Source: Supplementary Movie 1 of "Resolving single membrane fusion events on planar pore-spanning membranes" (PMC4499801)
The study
The authors build a cell-free assay from synthetic lipids and purified rat neuronal SNARE proteins. A flat membrane is spread over a gold-coated silicon nitride sheet with a regular array of 1.2 µm pores, and they ask how single vesicles interact with it.

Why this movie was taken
It is the main SNARE condition. The flat membrane carries a preassembled acceptor complex (syntaxin 1A, SNAP25a and a synaptobrevin 2 fragment); the added large vesicles (mean diameter about 325 nm) carry full-length synaptobrevin 2. Green is the lipid dye Oregon Green DHPE, put in the flat membrane; the gold quenches it on the pore rims, so the freestanding membrane over each pore shows as a green disc. Red is the lipid dye Texas Red DHPE, put in the vesicles. Single overlay panel, confocal, about 40 × 40 µm. Arrowheads A–F mark positions chosen for intensity traces. The movie covers 120 s; the supplement says 1000 frames, but this file holds about 298 distinct ones, so the spacing is uncertain. Scale bar 5 µm.

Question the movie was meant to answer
What do individual vesicles do at the membrane, and how do the red and green signals at each site change over time?

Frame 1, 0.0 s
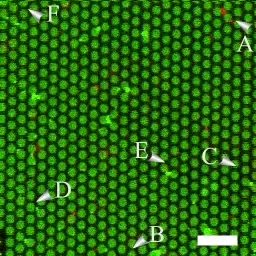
The acceptor membrane is intact and nearly free of bound vesicles, ready to act as a stand-in for the presynaptic plasma membrane. It carries syntaxin 1A and SNAP25a, held ready for binding by a synaptobrevin fragment. Full-length synaptobrevin 2 on an arriving vesicle should displace that fragment and zip up from its membrane-distal end toward the membranes, first docking the vesicle and then pulling the bilayers together. From other work, this can stop at docking, go on to hemifusion, where only the outer leaflets mix, or open a fusion pore. No calcium sensor or other regulator is listed, so the assay asks what SNAREs do by themselves. The pores leave aqueous space on both sides of the membrane, so a vesicle has somewhere to empty its contents.

Oregon Green fills essentially every pore evenly, so the bilayer spans them without obvious rupture, while gold quenches the dye on the rims. Brighter patches straddling several pores are probably excess membrane lying far enough above the gold to escape quenching. Texas Red appears only in a few small spots, the clearest near A, probably vesicles that have already arrived. Most pores show little Texas Red, so widespread lipid mixing has not occurred; one frame cannot separate docking from fusion.

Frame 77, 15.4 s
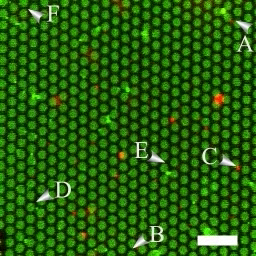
Vesicles are now docking, and a few that were already bound have merged their lipids with the acceptor membrane. The vesicle at C settles at about 5 s and keeps its Texas Red. The large one above it is blurred and shifting at first, then sharp and stationary by about 12 s, as expected when a tumbling vesicle is captured, probably by SNARE pairing; another docks above E at about 14 s. Other blurred spots come and go, so they are probably vesicles passing near the membrane.

The vesicle neighbouring A stays docked for about 10 s. At 10.3–11.3 s Oregon Green jumps at the same place, and its Texas Red drains over the next few seconds. Detachment would not add Oregon Green, so lipids probably exchanged through a connection, with sheet dye filling a vesicle body that stands clear of the quenching gold and has not flattened. Such complete loss hints that both leaflets mixed, but without a content dye a pore remains unproven. Two small bound vesicles, at the bottom edge (about 7 s) and right of D (about 10.5 s), also gain Oregon Green; the one right of D loses it within 2–3 s, so its body probably flattened at once.

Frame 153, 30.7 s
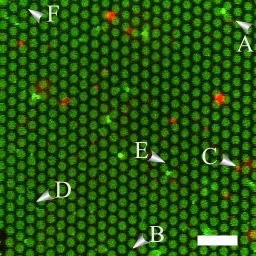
A second conspicuous vesicle, docked just left of E since about 3 s, merges its lipids with the sheet, this time with its dye caught escaping. From about 19 s Texas Red brightens on it and tints the surrounding pores while Oregon Green in those same pores dips; Oregon Green then fills the vesicle by about 21 s. The dip fits energy transfer to arriving Texas Red, an early sign of lipid mixing reported for this dye pair (PMC8071798). The outward spread rules out bleaching or detachment, and shows that lipids cross the rims between pores. By 30.7 s the site has the same dye balance as bright patches of sheet, so exchange is near complete and probably includes both leaflets. The compact Oregon Green spot lasts to 30.7 s, so the vesicle body probably remains on the sheet, joined by a neck.

A small vesicle right of D, bound since the start, also merges at about 28–29 s, leaving only weak Oregon Green. Docking alone does not set the timing: C and the large vesicle above it keep their Texas Red throughout. New vesicles settle left of centre by 18 s, below F at about 25 s and near the top at about 28 s.

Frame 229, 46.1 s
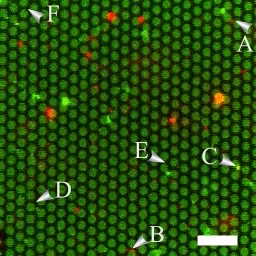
Lipid mixing is spreading to more docked vesicles, and they proceed at different rates and to different extents. The vesicle docked left of centre takes up Oregon Green between about 32 and 35 s and has lost nearly all its Texas Red by 38.4 s, yet its body persists. C, docked for about 33 s, gains Oregon Green at 37–39 s but loses only part of its Texas Red, then holds both dyes to 46.1 s. Hemifusion, with the inner leaflet holding its dye, or a constricted neck could explain this; colour alone cannot decide. The large vesicle above C starts at about 43 s: its Oregon Green climbs while Texas Red tints nearby pores and Oregon Green there dips, so its lipids do reach the sheet and long docking can still end in merger.

The compact remnant left of E shrinks from about 33 s and is gone by 38.4 s, so it probably collapsed into the sheet some 15 s after lipid mixing, although pinching off cannot be excluded.

Vesicles also settle at B by 41 s and near the top, right of the earlier one, at about 37 s, while one beside the left-of-centre remnant shifts between pores, so it is not yet firmly captured.

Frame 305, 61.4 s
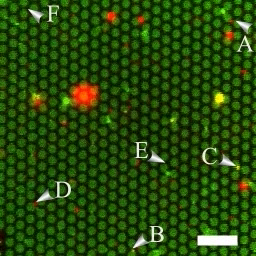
Lipid mixing now reaches several more docked vesicles after different waits. The vesicle above E takes up Oregon Green between 46 and 49 s, about 32 s after docking, and loses most of its Texas Red. The one below F, docked for about 25 s, switches at 49–50 s, loses nearly all its Texas Red by 53.7 s and then dims, as if its body were slowly flattening. B, docked for about 20 s, gains Oregon Green at 59.4–60.6 s but keeps roughly half its Texas Red, so only part of its lipid has exchanged. A small vesicle between C and the large vesicle, bound since the start, also merges at about 56–57 s. Small vesicles switch within 1–3 s of waits lasting tens of seconds, so the slow step lies between docking and merger.

The large vesicle above C fills with Oregon Green by about 49 s, then keeps both dyes, as C does. Hemifusion or a narrow neck would fit.

A small vesicle docks at D at about 48.5 s. A particle several pores wide (about 3 µm), probably a giant vesicle or cluster, comes into focus by about 51–54 s and drifts without visible mixing, so contact alone is insufficient. The shifting vesicle at left only overlaps existing bright patches.

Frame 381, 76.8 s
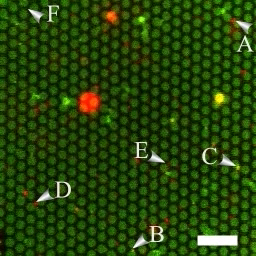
Two of the vesicles docked near the top are now joining the sheet, and one does so slowly enough to show the steps. The right-hand one, docked for about 28 s, keeps its Texas Red through 64.0 s. Oregon Green fills it over about 3 s, at 65–68 s, but Texas Red takes until about 74–76 s to drain, while nearby pores are tinted. Outer leaflets may have mixed before inner ones, or a narrow neck may have slowed exchange; C and the large vesicle above it, still carrying both dyes, could be held at a similar stage. The left-hand vesicle begins to gain Oregon Green at about 75 s as Texas Red tints nearby pores, the start of its merger. A small vesicle right of D gains Oregon Green at about 70–71 s.

Capture also reaches two more arrowheads: a faint vesicle docks at E at about 67 s and a brighter one at A at about 71–72 s, next to a weak spot present since the start. Small vesicles dock left of D and above right of B by 69.1 s. D remains unmixed. The vesicles below A and C drift off without leaving Oregon Green, and the giant particle still roams unmixed, so many encounters remain reversible.

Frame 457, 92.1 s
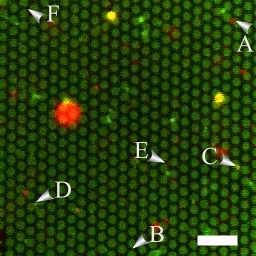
Merged vesicles now part ways: a large one near the top keeps its dye, B's finally collapses, and the small one at D switches almost completely. The left-hand vesicle near the top gains Oregon Green steadily from about 75 to 81 s, while Texas Red tints the pores around it and Oregon Green there dips, then keeps both dyes to 92.1 s. It has therefore released some lipid. Hemifusion or a narrow neck could hold the rest, but its Texas Red sits at the display ceiling, so a large store draining slowly would look the same.

B, partly mixed since about 60 s, loses both remaining dyes in one step at about 81–82 s. A partial exchange followed about 21 s later by loss of the whole body fits an intermediate that completes fusion and flattens, although pinching off would look similar.

D, docked since 48.5 s, keeps its Texas Red until about 86 s; by 87.5 s little but a faint Oregon Green spot remains, a wait of about 38 s.

The vesicle left of D stays unmixed. A vesicle settles above B by 79.4 s, and a blurred one beside C by 87.1 s. The giant particle drifts across the left-of-centre remnant; their mixed colour reflects overlap, not fusion.

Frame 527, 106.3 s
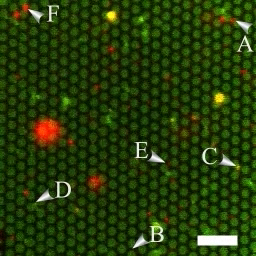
Docking and lipid mixing are still both under way late in the movie, so the sheet has not run out of competent acceptor sites. The vesicle that settled above B around 79 s holds its Texas Red through 99.2 s. It gains Oregon Green by 101.6 s, and by 106.3 s it is a compact spot with almost only Oregon Green: another merger after a wait of about 20 s, probably with the vesicle body still attached.

Fresh vesicles are captured at F by 96.8 s, beside F and below the left-hand top vesicle by 99.2 s, and beside A by 101.6 s. All stay put with their Texas Red, as expected for docked but unmixed vesicles.

C, the large vesicle above it and the left-hand top vesicle still carry both dyes, so their intermediate state is long-lived. The blurred particle beside C is gone by 94.5 s without leaving Oregon Green. The giant particle moves off the left-of-centre remnant, which still shows Oregon Green, confirming that their mixed colour was overlap.

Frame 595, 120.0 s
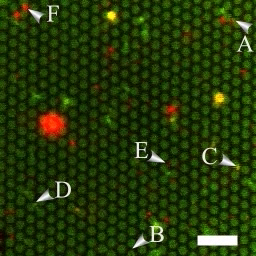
Lipid mixing continues to the end on an intact sheet. The vesicle at A, docked since about 71 s, merges at 111–112 s after a wait of about 40 s: Texas Red flares and spills over nearby pores, Oregon Green appears on the vesicle, and both fall within a few seconds, as if the body flattened. Its neighbour, captured at about 101 s, stays docked and keeps its Texas Red. The vesicle left of D, docked for about 45 s, does the same at 113–114 s: Oregon Green rises clearly as Texas Red disappears, then fades by 120 s. That sequence marks lipid mixing followed by quick collapse, not simple detachment.

The vesicles at F and beside it stay docked and unmixed, as does the faint one at E. C, the large vesicle above it and the left-hand top vesicle still carry both dyes, so SNAREs alone leave some vesicles stalled at docking or a partly merged stage.

The giant particle leaves focus at about 108–110 s, returns and drifts unmixed. The particle right of D departs without leaving Oregon Green, and another wanders above E. Encounter, docking and merger are thus separable steps; content release remains untested.

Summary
SNAREs alone capture vesicles and join their lipids to a pore-spanning sheet. In the companion movie with the acceptor blocked by soluble synaptobrevin, vesicles pass but none stays bound for 10 s and no site gains Oregon Green; here about 30 sites do. Capture therefore needs a free acceptor, although zippering itself is not seen. The sheet starts intact and almost free of vesicles. Vesicles dock from about 3 s, and mergers run from about 7 s to about 116 s. At many of them Texas Red spreads over neighbouring pores while Oregon Green there dips, best seen left of E at 19–25 s: direct evidence of escape into the sheet. In 17 clear cases the wait from docking to merger is 16–47 s, mostly near 33 s, whereas Oregon Green then fills small vesicles in 1–3 s and the largest in about 5–6 s. Waits clustered away from zero suggest several hidden steps before merger, as fitted in later work on this assay (PMC8071798), though unfinished waits are not counted. C, the large vesicle above it and the left-hand top vesicle keep both dyes for long periods. Others, including F and E, remain unmixed at 120 s.

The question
Largely answered for lipids. A docks at about 71 s and merges at 111–112 s. B docks at 40 s, exchanges about half its dye at 60 s, then loses both dyes at 81–82 s. C docks at 5 s, gains Oregon Green at 37–39 s and keeps part of its Texas Red to the end. D docks at 48.5 s and switches almost fully at 86–87.5 s. E docks faintly at 67 s and F at 94 s; both stay unmixed. The usual sequence is a Texas Red step, a brief flare with a nearby Oregon Green dip, then Oregon Green gain with full or partial Texas Red loss. The colours cannot separate hemifusion from a narrow neck, or prove content release. Oregon Green over the pores falls by about 55% while the sheet gains Texas Red, but by only about 3% in the blocked movie. Energy transfer to incoming Texas Red probably contributes, beside bleaching, so a plain bleaching correction could mislead; illumination settings are not known to match.

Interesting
1. Merged vesicles differ in afterlife. The left-of-centre body persists from 38 s to the end, the one left of E collapses after about 15 s and B's after about 21 s, while those at A and left of D fade within seconds. Local membrane tension, neck stability or vesicle size may decide collapse. I am fairly sure of the difference, not the cause; test by varying tension and vesicle size, with a content dye.

2. Dual-dye sites last 40 s to over a minute and include both small C and two large vesicles, so size alone does not explain them. C loses only part of its Texas Red and then holds level, and the large ones tint nearby pores yet stay at the Texas Red display ceiling. They may be stalled hemifusion, narrow necks or slow-draining stores. The persistence is clear, the mechanism open; bleach Oregon Green on one vesicle and follow recovery, quench outer-leaflet dye, and add a content marker.

3. Vesicles already bound at 0 s have very different fates. The one neighbouring A merges at about 10 s, one right of D at 28–29 s and one between C and the large vesicle at 56–57 s, while one near the left-of-centre remnant, up and to its right, keeps its Texas Red without gaining Oregon Green throughout. The last could hold too few SNARE pairs or be stuck to the rim. I am only moderately sure each is one vesicle; test with SNARE-free vesicles and faster imaging.

